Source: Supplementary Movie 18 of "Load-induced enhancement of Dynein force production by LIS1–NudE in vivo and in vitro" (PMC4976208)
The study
The authors use an optical trap to measure the forces with which microtubule motors (kinesin-1 and cytoplasmic dynein) move lipid droplets in COS1 cells and in a cell-free assay, and test the roles of the dynein regulators LIS1, NudE/NudEL and dynactin.

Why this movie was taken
It is an example from the cell-free assay. Lipid droplets purified from COS1 cells are supplied with ATP and brought by the optical trap onto taxol-stabilised, polarity-labelled microtubules fixed to a coverslip. The caption mentions no antibody or other treatment. Imaging appears to be label-free DIC (greyscale, no fluorescent marker). In this assay polarity is marked with axonemes or with bead-labelled seeds at the minus end; which was used here is not stated. A printed label, 'Plus End', is near the bottom of the single narrow panel. The clock at the top runs from 590.895 to 598.869, apparently seconds (about 8 s, 240 frames, about 33 ms apart). Scale bar 1 µm.

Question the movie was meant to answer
How does a purified lipid droplet behave over time on a microtubule of known polarity under the load of an optical trap?

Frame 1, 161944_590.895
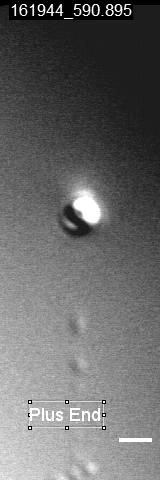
A purified lipid droplet, a neutral-lipid core wrapped in a phospholipid monolayer, still carries motors from the COS1 cell on its surface. Kinesin-1 walks toward microtubule plus ends and cytoplasmic dynein toward minus ends, each paying for its steps with ATP. The optical trap acts like a spring, so the farther motors pull the droplet from the trap centre, the harder it pulls back. Known polarity lets direction identify the likely motor class: travel toward the labelled plus end would suggest kinesin, and travel away from it dynein. How far the droplet gets, how long it holds under load and how it returns will show whether the active motors stall, detach or persist. From other work, dynein with LIS1 and NudE/NudEL can hold on longer under load, but nothing here yet shows which regulators are on this droplet.

At the start, one droplet, roughly 1.2 µm across in DIC, sits several micrometres from the plus-end label. The microtubule is barely resolved, and the small particles between the droplet and the label probably lie along or near its path, though their identity is uncertain. A single frame cannot tell whether the trap alone holds the droplet or motors have already engaged, so this position is only a provisional reference.

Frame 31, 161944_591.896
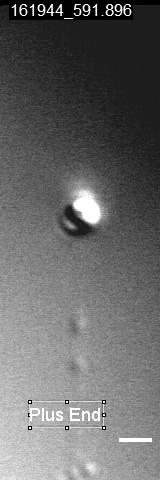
The droplet is held almost rigidly during this second: it moves by no more than about 10 nm along the microtubule, with only a few nanometres of jitter between frames, toward neither end in any sustained way. In other work, purified mammalian dynein walks at about 0.5 µm/s when little load opposes it [PMC4158905], and kinesin-1 is usually as fast or faster, which would have carried the droplet a good part of its own diameter, so unopposed transport is not happening here.

A free droplet this size would diffuse about 0.1 µm between frames, so something stiff confines it in every visible direction. The optical trap, switched on, is the likeliest holder. What the frames cannot tell is whether the droplet rests at the trap centre with no motor engaged, or whether bound motors have already pulled it off centre and are stalled against the trap, because the centre is not marked and no approach run has been seen. This second therefore gives a useful resting position, but no evidence yet for which motor is active.

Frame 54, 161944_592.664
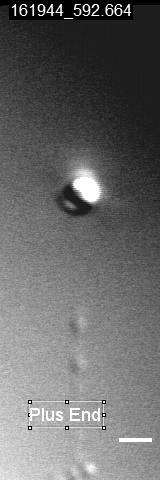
The trap has probably let go, and the droplet runs away from the labelled plus end, the polarity expected of cytoplasmic dynein. Until clock 592.23 it stays fixed to within nanometres. Then, within about a frame, two things change together: it begins to wobble by about 50 nm from frame to frame, both along and across the track, and it moves. The wobble is what a droplet on a flexible motor tether would show once a stiff trap was switched off or greatly weakened; a trap carrying the droplet along should have kept it steady.

The first 0.3 µm takes only about 0.07 s, roughly 4 µm/s and too fast for dynein stepping alone. The droplet may be springing toward motors that were already bound and straining against the trap, though thermal swinging on a tether could contribute. After that it advances at about 1 µm/s, reaching roughly 0.6 µm from rest, while the particles nearer the plus end stay put. That is faster than the roughly 0.5 µm/s of single activated human dyneins in vitro [PMC4158905]; several motors or additional regulators are possible reasons.

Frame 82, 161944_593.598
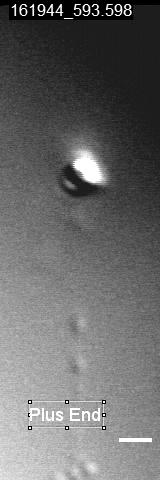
The droplet continues away from the plus end but no longer evenly: it runs, slows almost to a halt, then advances again. It covers about a quarter of a micrometre by 592.83, creeps forward only about 0.1 µm until roughly 593.4, then gains nearly another 0.2 µm at about 0.8 µm/s. The particles nearer the plus end do not move, and there is no sustained slip back during the slow phase.

Holding ground and then resuming is what dynein would do if it stayed bound while stepping slowly. The droplet keeps wobbling by about 50 nm along and across the track, so it still looks loosely tethered rather than held by a stiff trap. Growing trap load is therefore a poor explanation for the slowing, and a trap steered by the operator fits poorly too. Kinesin pulling the other way, a change in which dyneins are bound, or an obstacle on the microtubule could each cause it.

The droplet is now about one diameter from rest, beyond the usual near-linear range of a fixed trap. The altered DIC outline is more likely tilt or defocus than stretching.

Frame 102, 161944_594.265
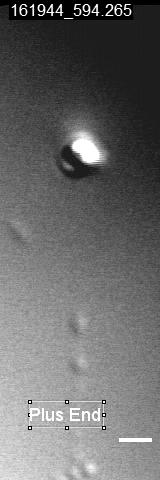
The droplet keeps moving away from the plus end, so dynein is still the best candidate for the active motor. It gains about another 0.55 µm, bringing it to roughly 1.75 µm from rest. About two thirds of that comes by 593.83, at about 1.6 µm/s on average; after a near halt of about a tenth of a second, it continues at a slower 0.6 µm/s. It makes no sustained return toward the plus end.

The droplet advances along the line of the small particles, keeping to within about 0.1 µm of it on either side, which supports the reading that those particles lie on its microtubule. Its loose wobble persists, so neither a fixed nor a steered trap seems to be holding it, and growing trap load is a poor explanation for the slowing. A change in how many dyneins share the work, drag from the surface, or brief kinesin engagement could each cause it, but the motors cannot be counted here. The particles near the plus end stay put, and a faint object, probably a loose particle diffusing nearby, drifts sideways, which argues against stage drift or flow.

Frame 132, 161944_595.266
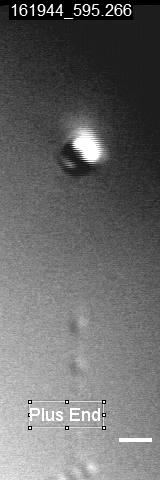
The droplet's run away from the plus end has given way to a halt lasting most of a second. It stays roughly 1.8 to 1.9 µm from rest, with a net gain of no more than about 0.1 µm, similar to its frame-to-frame jitter. This is longer than the earlier pauses, and it neither snaps back nor heads for the plus end.

A free droplet this size would probably diffuse several tenths of a micrometre in a second, yet this one wanders only about 50 nm along the track and does not spread farther with time, so something still holds it. Dynein bound but not advancing could be the tether, as could opposing kinesin and dynein, an obstacle, or a surface contact. The wobble is more than ten times larger than during the opening rest, so a stiff trap recentred here is unlikely, and the halt is not evidence of a stall under trap load. The same rocking, seen as interlace combing within single frames, makes rigid sticking less likely. The loose particle has faded from view, probably by diffusing out of focus.

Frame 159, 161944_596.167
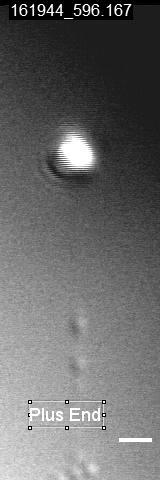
Dynein probably resumed pulling, then the droplet seems to have lost its hold on the microtubule. From about clock 595.27 to 595.83 it creeps roughly 0.25 to 0.3 µm farther from the plus end, at about 0.5 to 0.6 µm/s, reaching about 2.2 µm from rest. That gain suggests the earlier halt was a pause by motors still bound, not rigid sticking. It then slips back by about 0.1 µm, which is within about twice its jitter.

After 596.03 the droplet shifts back toward the plus end by roughly 0.4 µm, almost all of it in about 0.07 s, and also about 0.2 to 0.3 µm sideways, farther than it wandered during the run, while the small particles stay put. At about 6 µm/s this outpaces typical kinesin-1 stepping, so motor detachment followed by diffusion is more likely. Its altered, ringed DIC outline suggests that it also shifted in focus, as a released droplet would, so apparent displacement is less exact. It remains well over a micrometre from rest and does not fall back to it, as a working trap would make it do; rebinding or a loose tether remains possible.

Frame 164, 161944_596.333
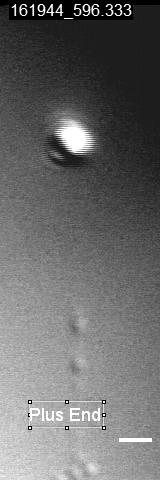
The droplet is now moving as if its motors had largely let go. It shifts about 0.1 to 0.2 µm farther toward the plus end, then reverses by about 0.6 µm in 0.13 s while the small particles nearer the plus end stay put. At nearly 5 µm/s, this outpaces both this droplet's sustained runs and typical dynein stepping, so its direction alone no longer points to dynein. A free droplet this size could typically diffuse about 0.3 µm along one axis in that time, so a large Brownian excursion, perhaps on a loose tether, is the simplest explanation.

The reversal also runs opposite to a pull toward the original resting place, which argues against a trap still acting from there. It brings the droplet back almost as far along the track as the run had reached, and its bright-and-dark DIC outline returns as well, so it is again near the depth of the run but about 0.3 to 0.4 µm to one side. Distances remain approximate while it moves through focus. Rebound dynein could contribute, but steady progress at about 1 µm/s would be needed to show it.

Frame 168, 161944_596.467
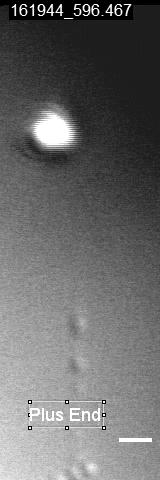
The droplet has probably come free of the microtubule. It moves mainly sideways, by roughly 0.65 µm in 0.13 s, with only about 0.1 µm of change along the track. The small particles stay put. Kinesin and dynein mostly drive cargo along the track, and a short motor tether would let the droplet swing only part of its radius across it. The droplet's centre is now about 0.9 µm to one side of the path it ran along, making a remaining motor tether much less likely, though not excluded.

Diffusion could carry a free droplet this far, but it would be a large excursion, and the sideways shift keeps one direction throughout. A local flow or an outside pull may therefore contribute. The ringed DIC outline gives way to a broader bright one, consistent with motion through focus, so the distances remain approximate. The small change along the track is too slight and brief to show renewed dynein activity.

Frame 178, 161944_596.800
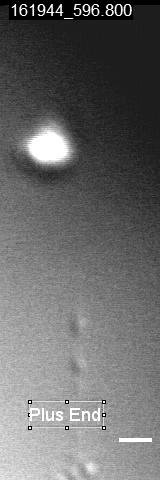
The droplet now behaves most like a freely diffusing particle, with no sign that a motor is carrying it. It shifts about 0.2 µm toward the plus end and back within 0.1 s, drifts sideways, then jumps about 0.3 µm toward the plus end in the last 0.07 s, while the small particles stay put. That jump, over 4 µm/s, is too fast for typical kinesin-1 walking. The net shift of about 0.5 µm is close to what Brownian motion would give a droplet this size in a third of a second.

If the particles mark the microtubule, the droplet is now nearly 0.9 µm to one side, which further weakens a short motor tether. The fast sideways shift of the last interval did not continue at that pace, so steady flow looks less likely. A weak trap could still bias the motion. The blurred, lopsided DIC outline probably reflects movement through focus, since surface tension should keep the droplet round.

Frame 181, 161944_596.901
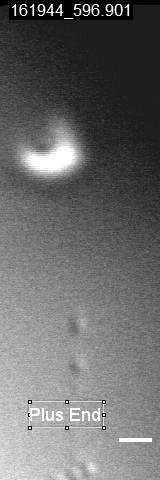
The droplet is probably still loose and now moving mainly in depth, toward or away from the coverslip that holds the microtubule. Within 0.1 s its compact bright DIC outline opens into a crescent around a darker centre, too abruptly for the droplet itself to be deforming, because surface tension keeps it round. The bright edge facing the plus end advances about 0.3 µm while the faint opposite edge hardly moves, so much of this apparent shift is probably defocus rather than transport by kinesin-1. The same caution applies to the plus-end jump in the last note, whose speed was probably overestimated.

Diffusion would typically carry a free droplet this size about 0.25 to 0.3 µm along any axis in this time, which is enough. Its buoyancy is too weak to matter over 0.1 s, but axial push from the trap could contribute. The droplet remains nearly 0.9 µm beside the line of stationary particles, with no sign of renewed motor-driven travel.

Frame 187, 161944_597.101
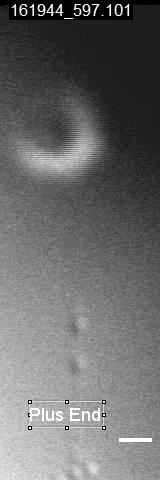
The droplet is drifting farther out of the microtubule's plane, so its motors are less likely than before to be holding the track. Its DIC image stays a bright crescent until about 597.00, then within 0.1 s dims and spreads into a broad, partial ring. The small particles keep their sharpness and position, so the droplet itself changed depth, rather than the microscope losing focus. If those particles mark the coverslip surface, the droplet probably moved out into solution, a direction the last note left open.

Kinesin and dynein span only about 0.1 µm at most, too short to tether a droplet that has risen much beyond that, though the depth is uncalibrated. Diffusion would give about 0.3 to 0.4 µm along one axis in 0.2 s, enough without any push from the trap. The widened ring also shifts sideways toward the particle line, perhaps by 0.3 to 0.5 µm, but spreading exaggerates this, and it does not indicate rebinding. Its growing diameter is defocus, not swelling or fusion.

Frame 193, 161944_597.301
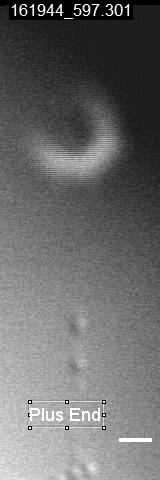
The droplet, still apparently free in solution, drifts back across the microtubule's line, a direction in which neither kinesin-1 nor dynein would normally carry it. Its out-of-focus ring moves sideways by about 0.5 µm over 0.2 s, mostly one way, while its position along the track only wavers by 0.1 to 0.2 µm with little net change. The small particles stay put. Diffusion would typically give about 0.4 µm along one axis in this time, so it is sufficient, although the consistent direction also leaves room for a weak trap pull or local flow.

The droplet's centre now lies roughly over the particle line, so sideways distance no longer argues against a motor tether; depth does. The ring dims and broadens, sharpens somewhat by 597.27, then softens slightly, suggesting movement in depth without a return to the starting focus. Being over the track is therefore not rebinding, and no dynein-like run has resumed.

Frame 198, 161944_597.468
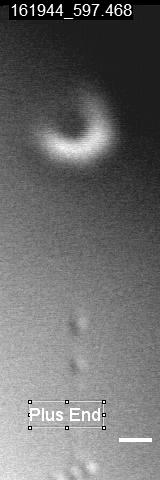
The droplet is probably moving back toward the microtubule's plane, which begins to bring its motors nearer the track but does not show that they have rebound. For the first 0.1 s its defocused ring changes little beyond small wavering. In the last 0.07 s it contracts, sharpens and brightens while the small particles stay as they were, so the droplet, not the microscope focus, changed depth. The ring is still open around a dark centre, unlike the compact image during the dynein-like run, so the return is incomplete.

The edge facing the plus end retreats by about 0.4 to 0.5 µm, but much of this is the ring shrinking; the droplet's centre probably shifts only 0.2 to 0.3 µm away from the plus end. Diffusion would typically give about 0.3 µm along an axis over the whole interval, so dynein is not needed. Axial trap pull could also contribute to the refocusing. The droplet remains roughly over the particle line, where kinesin or dynein could reattach if it comes close enough.

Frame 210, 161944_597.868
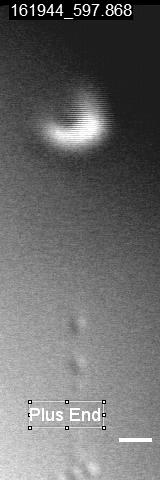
The droplet's return toward the microtubule's plane has not held, so its motors have probably not caught the track. Its defocused ring tightens and brightens until about clock 597.60, spreads and dims until about 597.80, then tightens again in under 0.1 s. The small particles keep their appearance throughout, so the droplet is probably wandering back and forth in depth. It also swings sideways by roughly 0.3 to 0.5 µm and back, with little net shift.

These reversals fit Brownian motion better than steady flow. A weak trap could also be confining the droplet, since it shows little net drift, but 0.4 s is too short to tell.

In the last 0.07 s, the edge facing the plus end withdraws by about 0.5 µm, though part of this is the ring shrinking. Even half that distance would mean 3 to 4 µm/s, too fast for typical dynein stepping. The move away from the plus end therefore does not show rebinding, which would require the droplet to settle in the track's plane and advance steadily.

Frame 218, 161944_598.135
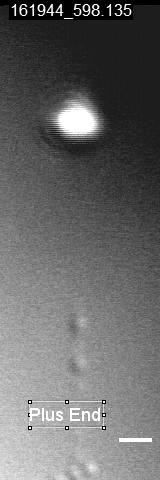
The droplet has probably come back close to the depth at which it was compact earlier, putting its motors in a better position to meet the microtubule, though nothing yet shows they have bound. Its ring briefly opens and dims at clock 597.90, then brightens and closes steadily into a compact image by 598.135, while the small particles keep their appearance. The return that failed to hold in the last interval has therefore now gone much further.

The droplet's centre barely shifts along the track and remains roughly in line with the particles. The edge facing the plus end withdraws by about 0.3 µm, but the closing ring accounts for most of that, so this is not a dynein run. Diffusion could carry the droplet back in depth within a quarter of a second; the one-way return also fits axial trap pull. Capture by a motor would have to show as a stable depth followed by steady travel.

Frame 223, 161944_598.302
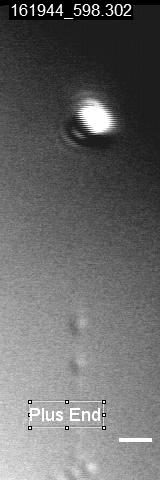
The droplet seems to have come still closer to the microtubule's focal plane without its motors catching the track. After a nearly still first frame, its DIC image sharpens from a compact bright spot into a bright side and a dark, finely fringed side, the same shading direction as the stationary particles. That supports the return in depth inferred in the last note, although the exact height remains unknown.

From about clock 598.17 the bright side moves steadily across the track by 0.5 to 0.6 µm. Part of this is the shading changing, so the droplet's centre probably shifts 0.3 to 0.4 µm, away from the particle line. Diffusion would typically give about 0.35 µm over the interval, though a weak sideways trap pull or flow could contribute.

Along the track it only wavers, ending about 0.1 µm farther from the plus end, so neither dynein nor kinesin shows sustained transport. A loose tether is again possible at this depth, but this sideways drift gives no positive sign of one.

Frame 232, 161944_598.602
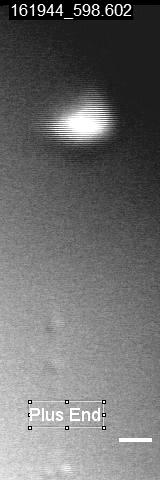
The coverslip and its microtubule now move under the droplet, so a change in the droplet's position no longer reports motor activity by itself. All the small particles, still until about clock 598.50, then shift together across the track by roughly 0.7 µm in 0.1 s and fade. No motor on the droplet could move them all at once, so the operator probably moved the stage and altered the focus.

By 598.57 the particles have gone about 0.4 µm while the droplet has hardly moved sideways, so a firm attachment to the track is unlikely. Chamber fluid should carry a free droplet along, so this lag hints that the trap holds it, though diffusion could account for part. The droplet then smears the same way, possibly starting to follow.

Its dark fringe was already fading by 598.43, before the particles moved, so the droplet probably changed depth first. Its slight shift toward the plus end is too blurred to suggest kinesin.

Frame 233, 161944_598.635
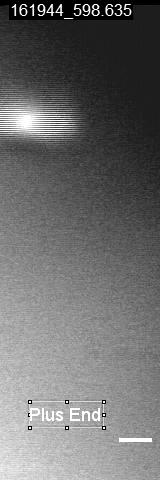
Something other than the droplet's motors now moves it: it is swept sideways across the track by roughly 1.5 to 1.8 µm in 0.033 s, about 50 µm/s. Kinesin or dynein at 1 µm/s would cover only about 0.03 µm in that time, and diffusion about 0.15 µm. Its position along the track barely changes, so there is no transport toward either microtubule end. The two interlaced halves of the frame show it in well-separated places, so it moves during the exposure itself.

The droplet goes the same way the particles had started to move, and they are no longer visible. Stage motion carrying the chamber and its fluid is therefore the likeliest cause, although a steered trap could also do this: drag on the droplet would be only about half a piconewton. The last note's hint that the trap holds it now looks weaker, unless the trap let go or moved. The droplet is partly leaving view, so its motor-driven behaviour can no longer be followed here.

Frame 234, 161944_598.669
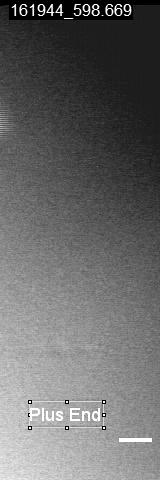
The droplet is still being carried sideways off the microtubule's line by an outside force and has almost left the field, so its motors can no longer be assessed. Its trailing edge moves about 2 µm in 0.033 s, roughly 60 µm/s and dozens of times faster than kinesin-1 or dynein stepping. Only an interlaced sliver remains, at nearly the same distance along the track, so this is still not transport toward either microtubule end.

The similar speed and direction over two frames fit a sustained stage movement better than Brownian motion. A fixed trap holding the droplet would have kept it in view, so either the trap was not holding it or the trap itself was steered.

With the particles gone, the plus-end label no longer marks a visible track. The evidence for motor activity therefore remains the earlier dynein-like run of about 2 µm and its probable release; the droplet's exit shows neither a motor stall nor a detachment under a known load.

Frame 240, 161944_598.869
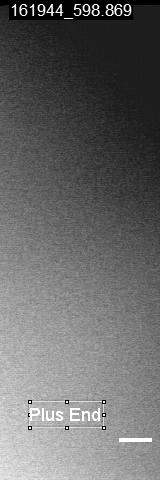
The droplet is no longer in view, so this last 0.2 s says nothing new about its motors. Its last sliver is gone by clock 598.702, and neither droplet nor particles reappear, leaving only the uneven DIC background. An exit without return fits the field having been moved away from this stretch of microtubule. The empty field does not mean that the droplet burst or dissolved, or that the microtubule depolymerised.

The movie's motor evidence therefore rests on the earlier run: about 2 µm away from the plus end in roughly 3.6 s, with pauses but no sustained plus-end travel, probably driven by dynein. That run began when the droplet lost a stiff hold, probably the trap's, and its pauses came while it was wobbling freely, so they are unlikely to be stalls against a stiff trap. Whether motors were already straining during the opening rest cannot be read without a marked trap centre or a force trace. The droplet then apparently lost the track and wandered in depth and sideways without clear rebinding, and which dynein regulators were present remains unknown.

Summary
Lipid droplets purified from cells keep kinesin-1 and dynein on their surface. With ATP, kinesin-1 pulls toward microtubule plus ends and dynein toward minus ends, while an optical trap resists with a spring-like force. Here the droplet was held to within about 10 nm until clock 592.23, probably by the trap. It then jumped about 0.3 µm in 0.07 s, began to wobble by about 50 nm from frame to frame, and ran away from the labelled plus end, as if the trap had been switched off or greatly weakened. The run covered about 2.1 µm by 595.87, mostly at 0.5 to 1.6 µm/s, broken by slow phases and most of a second of halt around 594.4 to 595.27. Stationary particles rule out field drift, so dynein is the likeliest motor. After 596.03 the droplet probably lost the track: it moved sideways and changed depth (crescent image, 596.901), spreading at about 0.25 µm²/s along each visible axis, as a freely diffusing particle of this size would. It came back near its earlier focus by 598.135 without clear rebinding. From about 598.5 the particles shifted together, and by 598.702 the droplet had left the field, probably through stage movement.

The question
Partly answered. On a microtubule of marked polarity, the droplet stayed put while stiffly held, ran toward the minus end with pauses and no sustained reversal once that hold was gone, then apparently detached. The frames from 592.23 to 595.87 show the run, and those from 596.03 to 596.9 show the probable release. Only the first 1.3 s seem to be under trap load, and they do not show whether the droplet sat at the trap centre or was stalled away from it; the quick first jump hints at motors already bound and straining. The run itself was probably almost unloaded, because the droplet wobbled loosely throughout and did not fall back to its resting place when released. In cells, droplets that fail to escape a trap fall back quickly to its centre [PMC6335402], and in a companion movie of this assay a droplet that had run over a micrometre toward the minus end returned to its original place. Stall force and time held under load cannot be read here. The last frames, after about 598.5, report handling rather than motors.

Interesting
First, the droplet goes from held to running within about a frame (592.23 to 592.33). Motors that were already bound and straining would explain the jump; thermal swinging on a tether is the alternative. I am fairly confident that the stiff hold ended and much less sure that the motors had been stalled. A recorded trap shutter and a position trace relative to the trap centre would separate these.

Second, the droplet slows or halts and resumes without sustained slipping back (592.93 to 593.4; 594.4 to 595.27), while little trap load seems to act on it. During the long halt it wanders only about 50 nm along the track, so a tether still holds it. Bound dynein may hold its place while not advancing, kinesin may oppose it, or something on the microtubule may block it. I am moderately sure of the pauses and unsure of their cause. Blocking kinesin, or adding LIS1 and NudE, while recording position and force would test this.

Third, the droplet shows no sustained plus-end run, although both motor classes may be present. In another companion movie a droplet does run toward the labelled plus end, so plus-end motors can be active in this assay; here they could be scarce, inactive or simply unbound by chance. One droplet gives low confidence. Scoring direction across many droplets, with kinesin- or dynein-blocking antibodies, would test this.

Fourth, after release the droplet does not clearly rebind, even when back near focus and over the track at about 598.135. Few motors able to bind, or their placement on the surface, could limit recapture, but so could its unknown height. Confidence is low. Holding droplets at calibrated heights above the microtubule and measuring binding probability against motor number would test it.

